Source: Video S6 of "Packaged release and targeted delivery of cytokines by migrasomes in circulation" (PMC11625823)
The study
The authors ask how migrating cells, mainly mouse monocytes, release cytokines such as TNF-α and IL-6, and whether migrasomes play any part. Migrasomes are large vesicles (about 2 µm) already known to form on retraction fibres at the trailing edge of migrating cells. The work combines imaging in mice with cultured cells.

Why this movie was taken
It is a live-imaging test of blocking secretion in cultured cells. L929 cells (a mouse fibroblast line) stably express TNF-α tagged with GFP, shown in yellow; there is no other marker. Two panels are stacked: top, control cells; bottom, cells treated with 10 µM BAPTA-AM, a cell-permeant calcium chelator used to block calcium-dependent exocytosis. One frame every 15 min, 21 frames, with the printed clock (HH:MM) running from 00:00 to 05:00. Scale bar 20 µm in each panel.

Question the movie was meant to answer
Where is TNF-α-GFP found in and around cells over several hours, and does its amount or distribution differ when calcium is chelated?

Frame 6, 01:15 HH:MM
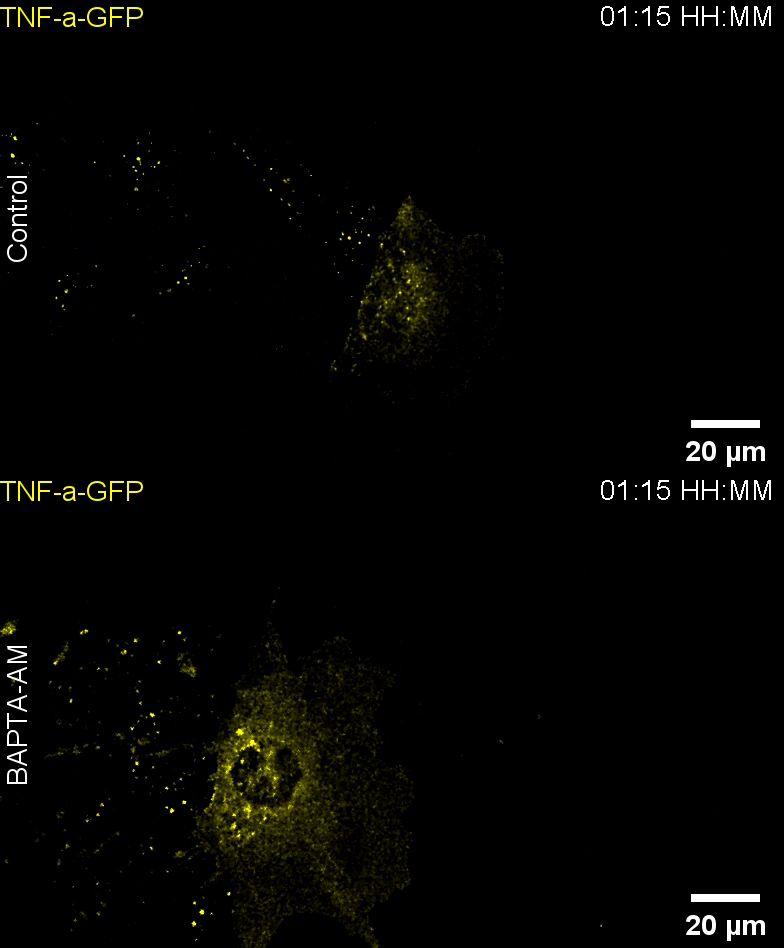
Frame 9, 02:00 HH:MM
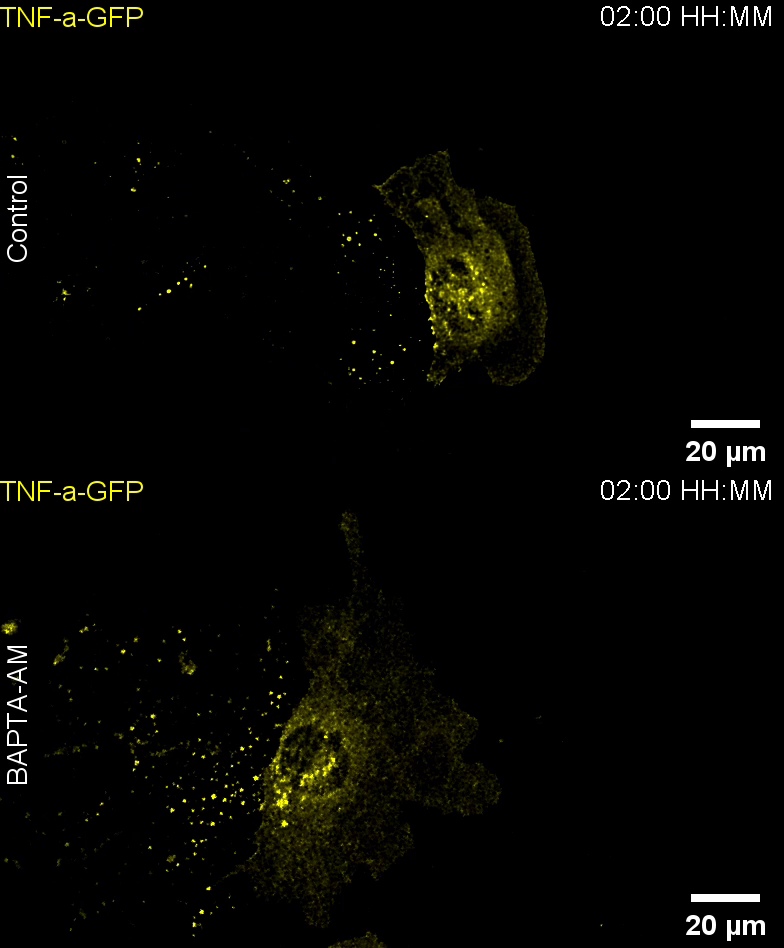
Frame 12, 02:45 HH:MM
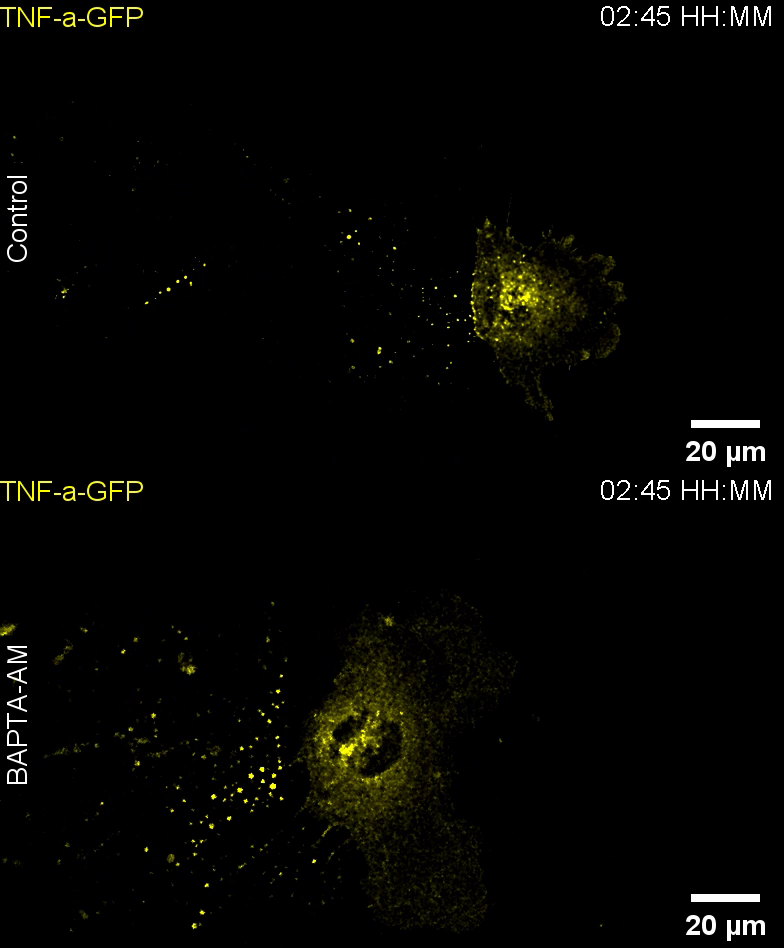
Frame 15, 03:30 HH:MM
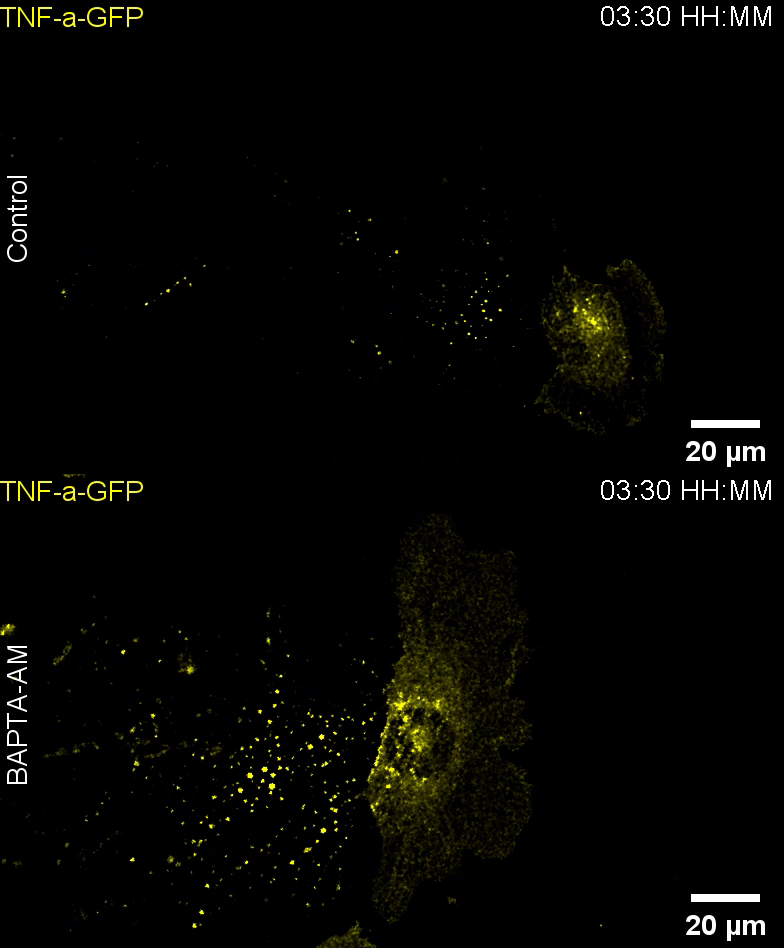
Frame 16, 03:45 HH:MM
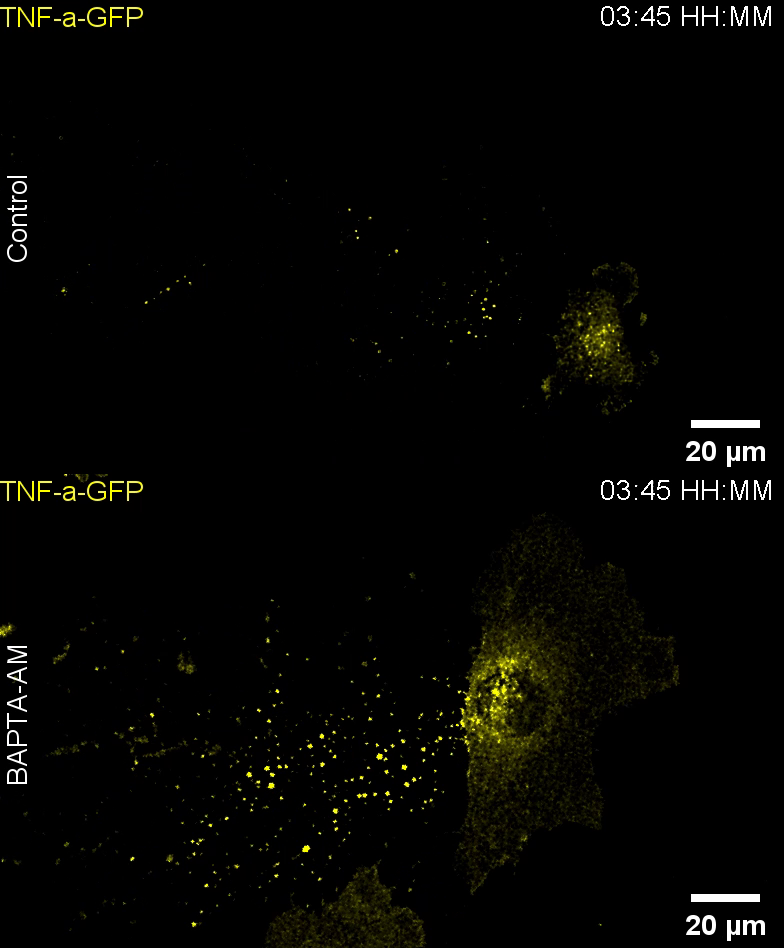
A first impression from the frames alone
The chelated cell keeps delivering TNF-α-GFP to its rear and leaves the heavier trail. Seen: puncta collect along the rear margin (clearest at 03:30), and dozens of round spots occupy that ground once the cell moves on (03:45), with more added to 05:00. A simple block of calcium-dependent exocytosis might have been expected to keep cargo inside the cell. Inference: rearward transport and shedding of TNF-α membrane may not need the calcium that BAPTA buffers, and unfused carriers may pile up in the deposits. Incomplete buffering, higher expression or the larger cell could also explain it.

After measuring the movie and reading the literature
Calcium-chelated cell still leaves cytokine-filled spots behind
One fibroblast treated with a calcium chelator kept moving TNF-α to its rear and left a denser trail of TNF-α spots than one untreated cell, which is the result the paper made this movie to show and quantifies in its Supplementary Fig. S3a.

What this movie cannot test comes first. It holds one cell per arm, unmatched in size and signal, with no membrane, calcium or fusion marker. It can show where TNF-α-GFP goes; cause and mechanism must come from elsewhere.

Migrating fibroblasts leave retraction fibres and migrasomes behind. The first reader said the chelated cell keeps sending TNF-α-GFP rearward and leaves the heavier trail. Both parts are seen in this pair. Puncta favour the rear half in 21 of 21 BAPTA frames (17 of 21 in control), and the rear margin is richest at 03:30, as described. Trail spots grow from 38 to 278 by frame 19, while the control holds 67-82 and then fades. On freshly vacated ground, using only control steps in good focus, BAPTA leaves 3.8 spots per 100 µm² against 2.0, and about 3.4 times the signal. The signal excess holds across detection thresholds.

Several measurements limit this. As a share of whole-cell signal, BAPTA sheds less than the control early (0.8% against 1.5% per step) and more only later. Its cell carries about 2.4 times the signal. The control loses focus at frames 5-6 and dims late. Between 03:30 and 03:45 the BAPTA cell jumps 24-26 µm and its deposits lose 30% at once, while the control moves about 2 µm. The paper's stills also disagree with the movie clock for BAPTA only. I infer missing frames, so the reader's sudden crop of spots spans more than 15 minutes. Deposits seem to last longer under BAPTA, but only in 14 of 20 steps, and control focus could explain it.

The interpretation, that delivery continues while carriers fail to fuse, is the authors' own. The Video S6 legend and text state the result, and Fig. S3a plots these cells among more than 50. Fig. 1g,h shows it in monocytes and Fig. S2 shows more carriers in BAPTA migrasomes. An earlier L929 study at the same dose reported unfused vesicles by electron microscopy, loss of the migrasome calcium signal, and tenfold cytokine accumulation. True calcium independence of transport remains untested.

In the one other BAPTA movie, S7, shedding continues, but the heavier trail is inconsistent and largely follows a sudden focus-like drop in the control. In S4 and S5, trails accompany migration in 2 of 2.

Verdict: real in this pair, already in the source paper, mechanism not shown by this movie. What remains is technical: a probable time gap in S6 and a focus change in S7.

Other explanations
1. Larger, more strongly expressing cell sheds more (about 45% as a contributor in this pair): whole-cell signal 2.4x, shed fraction only about 1.4-1.8x overall and lower early. Against as full account: the papers' many-cell ratios.
2. Control focus loss exaggerates contrast (about 60% contributor, 10% sole): checks. Against: excess remains in the good-focus control steps.
3. Missing BAPTA frames inflate the apparent rate (about 75% that frames are missing; 5% sole cause): a check. Against: excess per area remains with that step removed.
4. Incomplete calcium buffering (about 15%): not testable here; Fluo-8 control in the earlier paper argues against it in migrasomes.
5. Slower loss of deposits rather than more deposition (about 30% contributor, may be the same fusion block): median retention per frame 0.90 vs 0.74, but BAPTA is higher in only 14 of 20 steps and control retention tracks control cell brightness (r = 0.63; 0.31 after step 7), so focus and bleaching are not excluded.

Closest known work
PMC11625823 (opened): the source; same cells, finding and interpretation.
PMC11291916 (opened), nearest other paper: L929, 10 µM BAPTA-AM for 10 h; more intraluminal vesicles, more Rab8a, Rab11, VAMP2 and VAMP3 vesicles in migrasomes, Fluo-8 signal lost, M-CSF and CCL2 up 9.5x and 10.6x in migrasomes, about 1.3x in cell bodies. Same cell line, dose and mechanism; differs in cargo and in using fixed staining for the cytokines.
PMC11977381 (opened): commentary restating the source.
Left as new: nothing biological; only the probable time gap in S6 and focus change in S7.

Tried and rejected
Whole-panel intensity: rejected, dominated by control focus. The 03:30->03:45 step as rapid shedding: rejected, 24-26 µm jump. Detector noise: rejected by empty ground ahead. Threshold dependence: rejected over 6-40. Late-movie control as comparator: rejected, yields near zero while the cell itself dims. S7 as independent proof of a heavier trail: rejected. "Sheds a larger share of its signal throughout": rejected, reversed early. Limits: segmentation is approximate, a second cell is excluded by a fixed box, and bright BAPTA spots near display saturation are underestimated.

